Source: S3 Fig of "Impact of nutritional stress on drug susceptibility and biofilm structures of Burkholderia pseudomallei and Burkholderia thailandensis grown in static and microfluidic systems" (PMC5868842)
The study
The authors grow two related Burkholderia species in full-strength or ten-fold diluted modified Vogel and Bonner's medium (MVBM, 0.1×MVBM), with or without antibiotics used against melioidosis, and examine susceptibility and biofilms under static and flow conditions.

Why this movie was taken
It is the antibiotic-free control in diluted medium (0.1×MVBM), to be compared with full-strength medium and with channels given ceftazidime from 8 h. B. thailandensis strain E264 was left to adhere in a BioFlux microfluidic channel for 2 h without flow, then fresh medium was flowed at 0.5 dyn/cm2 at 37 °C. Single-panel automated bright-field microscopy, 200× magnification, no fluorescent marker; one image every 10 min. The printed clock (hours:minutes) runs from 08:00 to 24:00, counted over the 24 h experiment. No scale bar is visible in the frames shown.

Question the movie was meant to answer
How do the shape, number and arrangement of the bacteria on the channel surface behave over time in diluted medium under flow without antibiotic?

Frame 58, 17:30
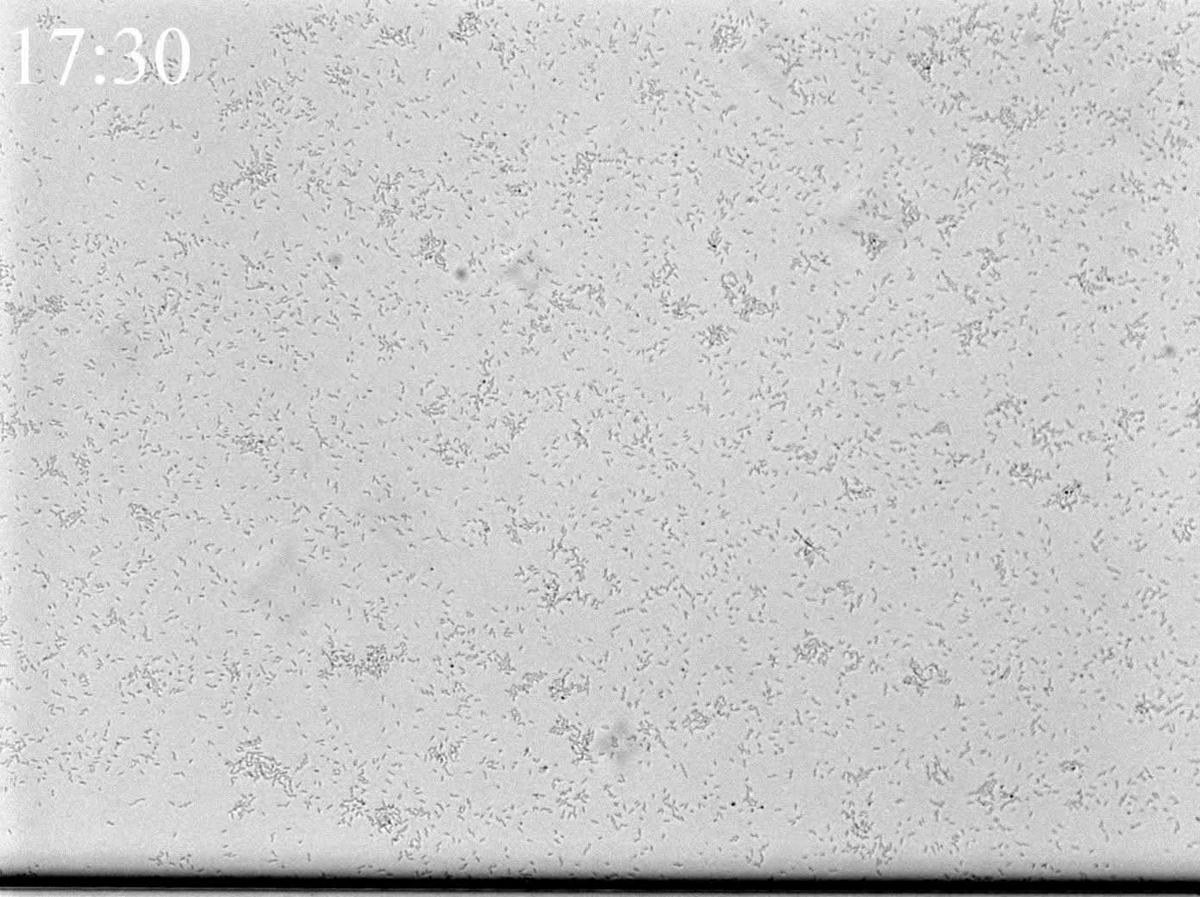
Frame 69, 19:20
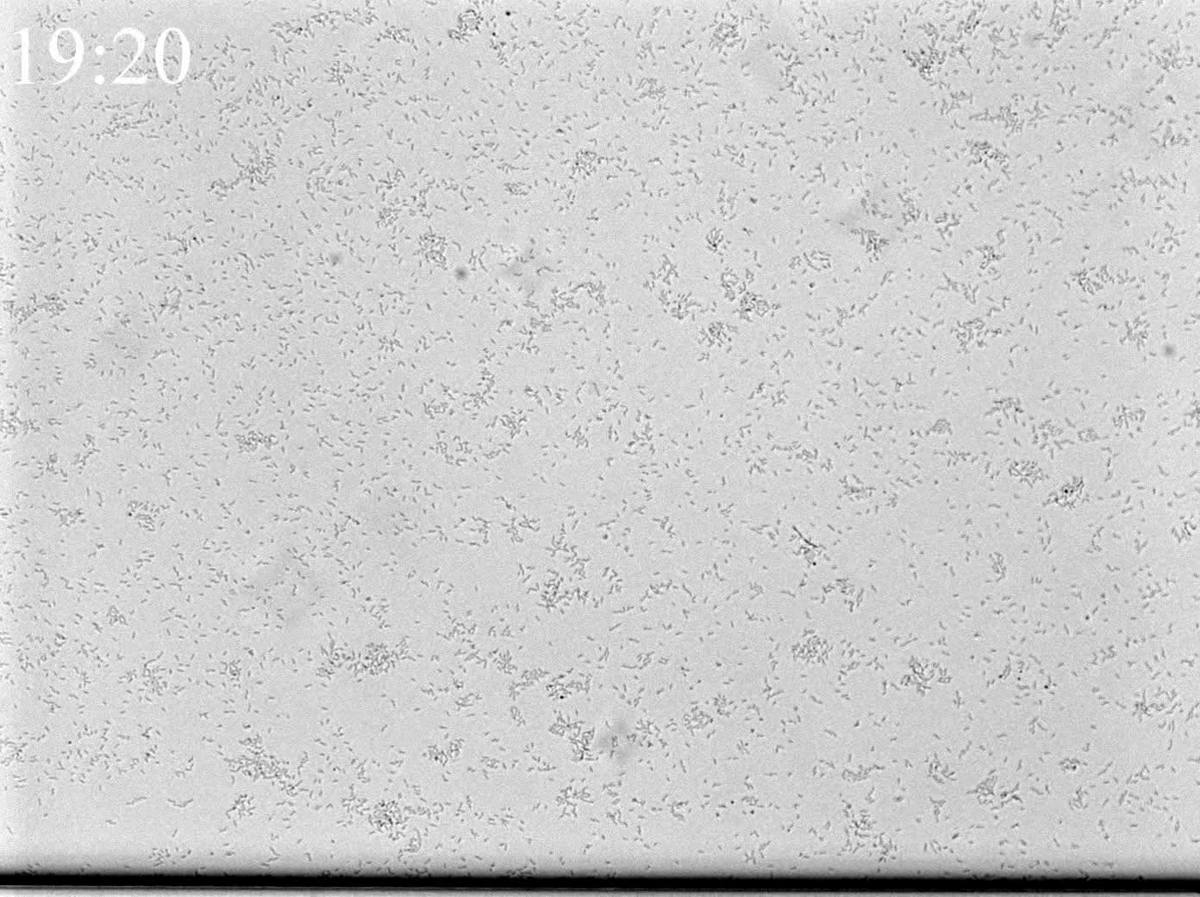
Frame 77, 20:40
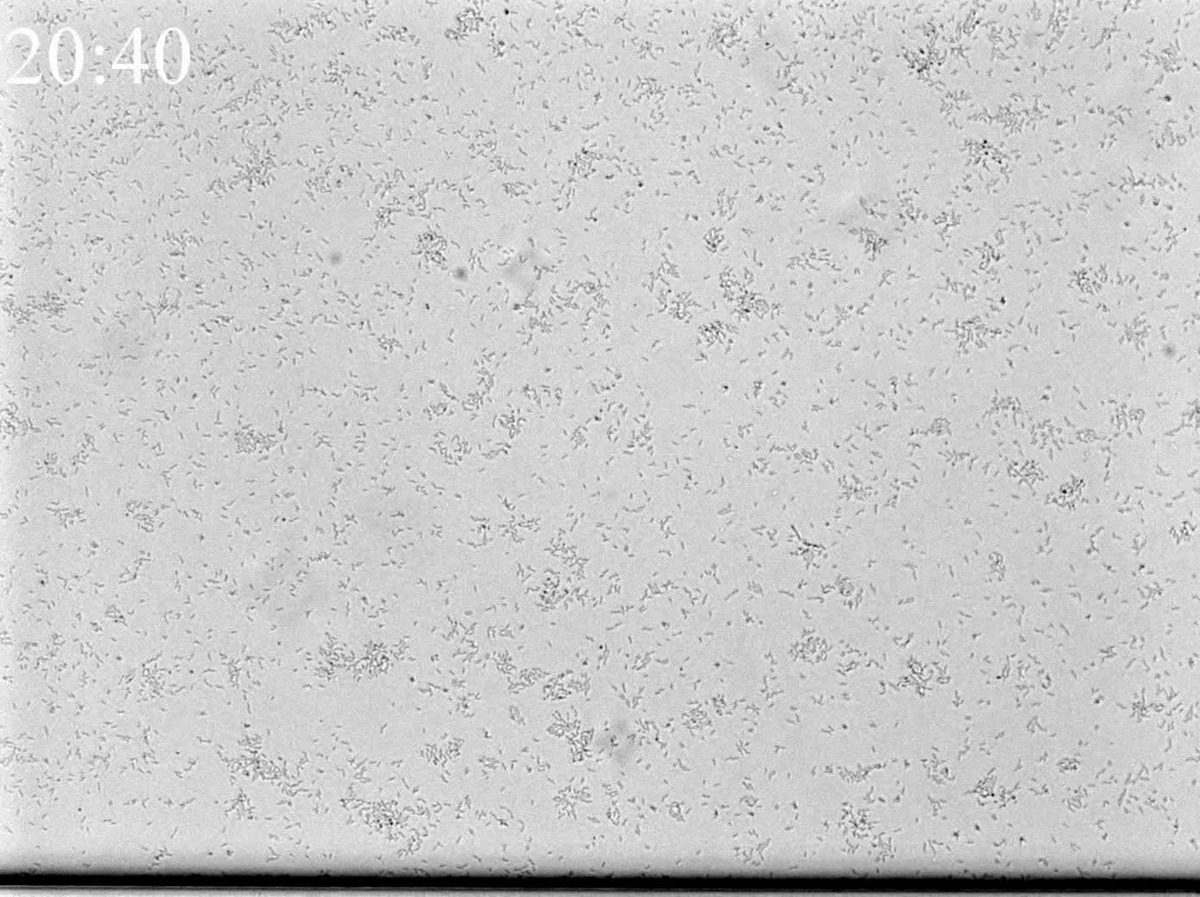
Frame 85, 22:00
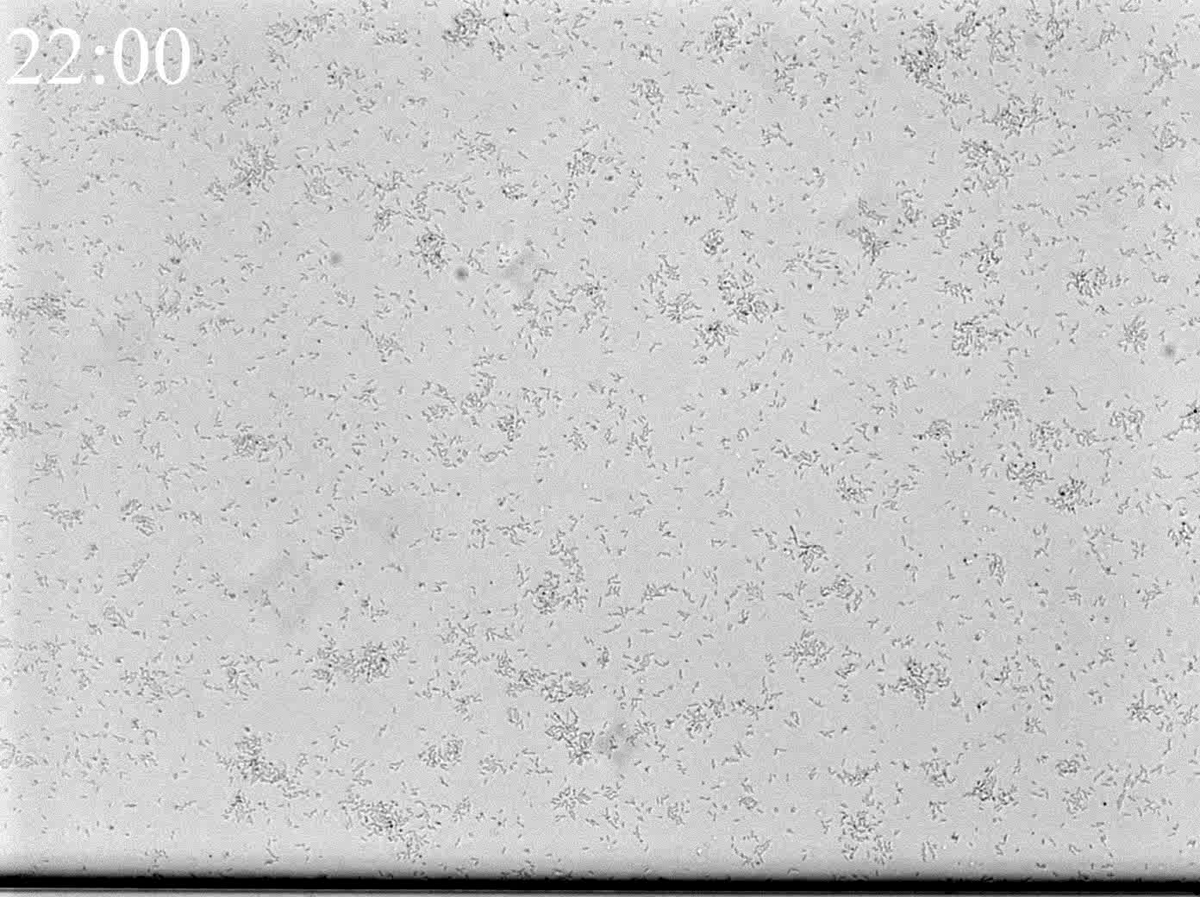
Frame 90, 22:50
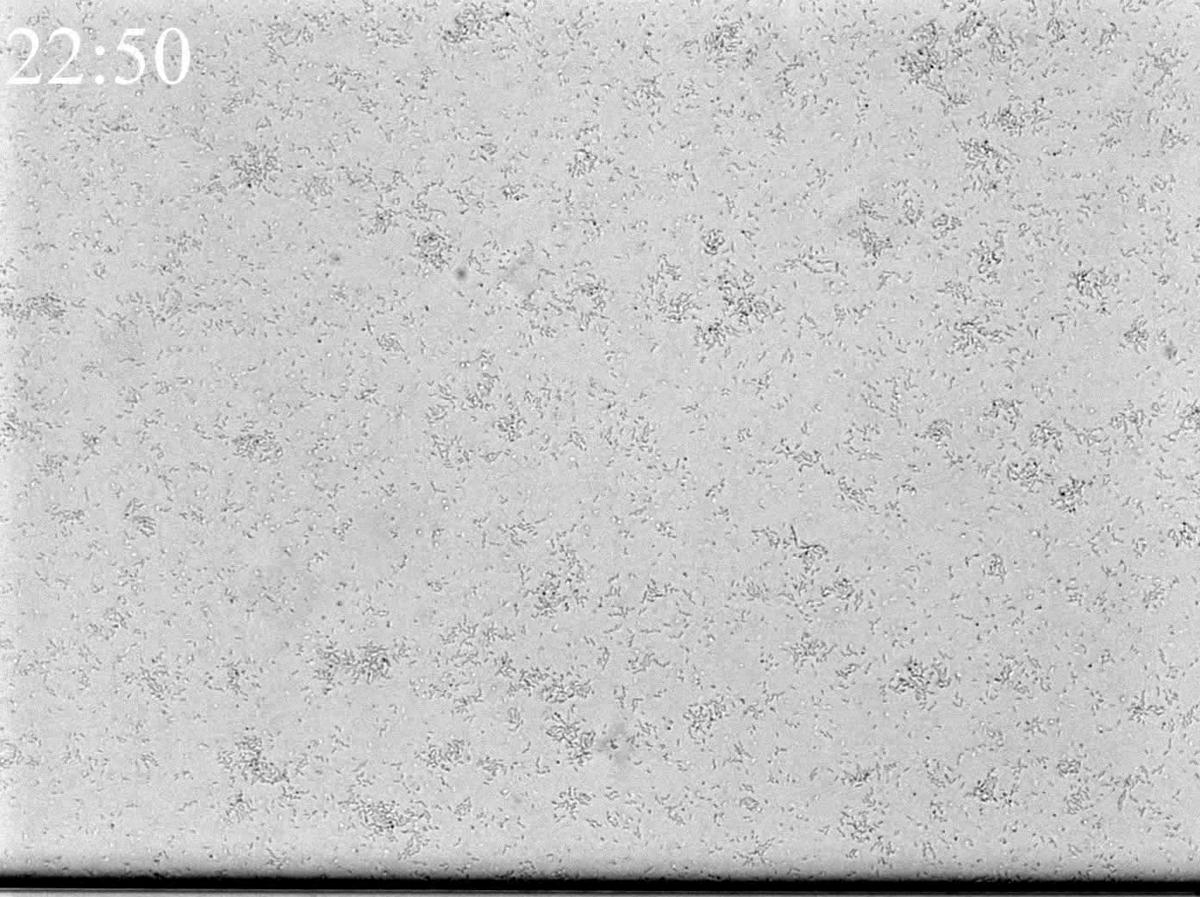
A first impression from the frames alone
Switch from letting daughters go to keeping them: clusters loosen by mid-movie, then become fuller while singles leave. Seen: between 13:30 and 17:30 several founder clusters loosen into separate short rods. Between 19:20 and 20:40 single rods thin by about a sixth, yet covered area hardly changes because remaining rods lengthen and small groups become more numerous and fuller. By 22:00 a fan of rods and a rounded group have broadened. Inference: the same surface population seems to change from a dispersing to an aggregating mode in unchanged nominal medium, with isolated cells disfavoured. Delayed daughter release, cell-cell adhesion or late matrix production could cause this. Selective loss of singles alone would not make groups fuller.

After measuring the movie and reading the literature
Lone bacteria wash off late; clustered bacteria stay
In one trackable field of thin medium under flow, lone Burkholderia held the channel floor almost perfectly until mid-movie, then vanished at a rising rate (92 of 1,866 ten-minute observations late, against 2 of 1,715 early), while tightly grouped bacteria mostly stayed and the scattered layer became clumpier again.

Only one field of one replicate can test this, flow was not recorded, and nothing in the movie marks matrix or adhesion. What follows is what was seen there; the cause is untested.

The first reader saw bacteria first letting daughters go and later keeping them. The turn is real; the explanation is mostly different.

Until mid-afternoon a lone rod is an almost permanent resident: of rods already seen for an hour, 2 of 1,715 observations ended in loss within ten minutes. Two hours later the biomass beside it is only 1.1 times what it was, so nearly all growth leaves. New singles fill the empty floor and clustering falls to a minimum near 18:00. Founder clusters do not measurably loosen.

Then lone rods go: 38 of 1,720 at 16:10-18:00, 92 of 1,866 at 19:10-21:00. Late losses are graded: 3.5% with one or two neighbours, 2.6% with three or four, 1.4% (109 of 7,805) with five or more. Lone loss exceeds dense loss in all 12 sectors late, but not clearly in the middle window (8 of 12). The difference survives in rods at least three hours old (44 of 1,227 against 60 of 5,364) and in bright ones, though old dense rods also rise somewhat, from 0.6 to 1.1%. The detector would catch 91-97% of losses. Clustering climbs again at matched sharpness, clearly by 20:40-21:00.

Are daughters now kept? Around surviving lone rods, no: retained biomass is 1.00-1.08 late against 1.1-1.2 earlier. A peak count suggested a slight gain, but long rods can count twice. Inside groups some must be kept, since measured loss with randomly placed newcomers cannot rebuild the clustering in simulation; the share overlaps that of the growth phase under one loss law and exceeds it under another. Fixed clusters gain 6% in count and nothing in area, and a relative threshold shows group size falling. So 'fuller groups' and longer rods are weak, and a switch is not shown.

The best reading is that staying on the wall comes to depend on company. Contact, matrix or cohesion are inferences; a slow rise in shear remains open.

Full-strength medium thins and coarsens earlier, but gaps open at the same time with ceftazidime, so this is no clean repeat. The drug movie in dilute medium is filamentous.

The paper calls this film 'dispersed bacteria', and its Fig 6 skips from 16 to 24 h. Weaker hold of single than clustered E. coli is known, as is a staphylococcal exodus before microcolonies. What is left is the late onset and the grading by neighbours.

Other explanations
1. True switch to keeping daughters (first reader). For: simulations demand local additions; some groups broaden. Against: lone survivors gain no more biomass, fixed-cluster area flat. About 28%, inside groups only.
2. Focus, threshold or detection artefact. For: contrast drifts; the relative threshold gives the opposite trend in group size; early dense-cell 'loss' exceeds lone loss in 12/12 sectors, probably peak jitter in crowds. Against: jitter would hide, not create, the late excess; sensitivity 0.91-0.97; effect survives in bright rods. About 5% for the loss result.
3. Flow disturbance or slow shear rise. For: would strip weakly held cells; flow not recorded. Against a single event: gradual, in all sectors, though sector rates vary 1.3-10.1%. A slow shear rise is not excluded; about 25% as contributor.
4. Cell age. For: late new lone rods are lost faster (11-14% at frames 68-85), and the late rate falls from 4.93 to 3.59% in older rods. Against: the excess persists at >=3 h. About 15% as part of the effect.
5. Lone rods moving into groups. Against: 4.1% per step have nothing within 7 px for an hour. Longer jumps are untestable. About 10%.
6. Aggregating genetic subpopulation (E264 duplication, PMC12124856). Untested; about 10%.

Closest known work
Nearest: PMC4604555 (passages opened): E. coli on PET; single cells in lag phase are more likely to detach than clustered cells in log phase, microcolonies bind more strongly. Same: lone leave, clustered stay. Differs: no continuous flow, separate specimens rather than tracked cells, and lone-cell loss is early, whereas here it is near zero early and grows late.
PMC6960292 (opened): S. aureus in BioFlux; thin mat, nuclease-driven 'exodus', then microcolonies. Same device and order; differs in organism and mechanism, no neighbour-number loss measured in passages read.
PMC11263347 (opened): E. coli under flow, single cells tracked, non-dividing better-adhering cells; no late neighbour-dependent loss in passages read.
PMC12124856 (opened) and PMC3990724 (opened): E264 duplication and BcpAIOB favour biofilm; possible mechanisms, no tracked retention in passages read.
PMC12844980 (abstract only): S. aureus growth-exodus-regrowth coverage model.
Left as new: the late onset and the grading by neighbour number in tracked Burkholderia.

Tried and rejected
Relative-contrast threshold: group size falls with time, opposite to the fixed threshold; dark specks set its percentile. Peak counts after frame 88: focus and speckle. Raw 60-min persistence in crowds: chance match 0.55-0.60, replaced by deletion-calibrated loss. Peak-count fate of lone rods: two peaks per long rod, replaced by mask area. New-rod age class: only 73-84 per late window, replaced by the 3-h age match. S1 single-cell fate: too dense and defocused; S1 as a clean repeat: dropped because S2 opens gaps at the same time.

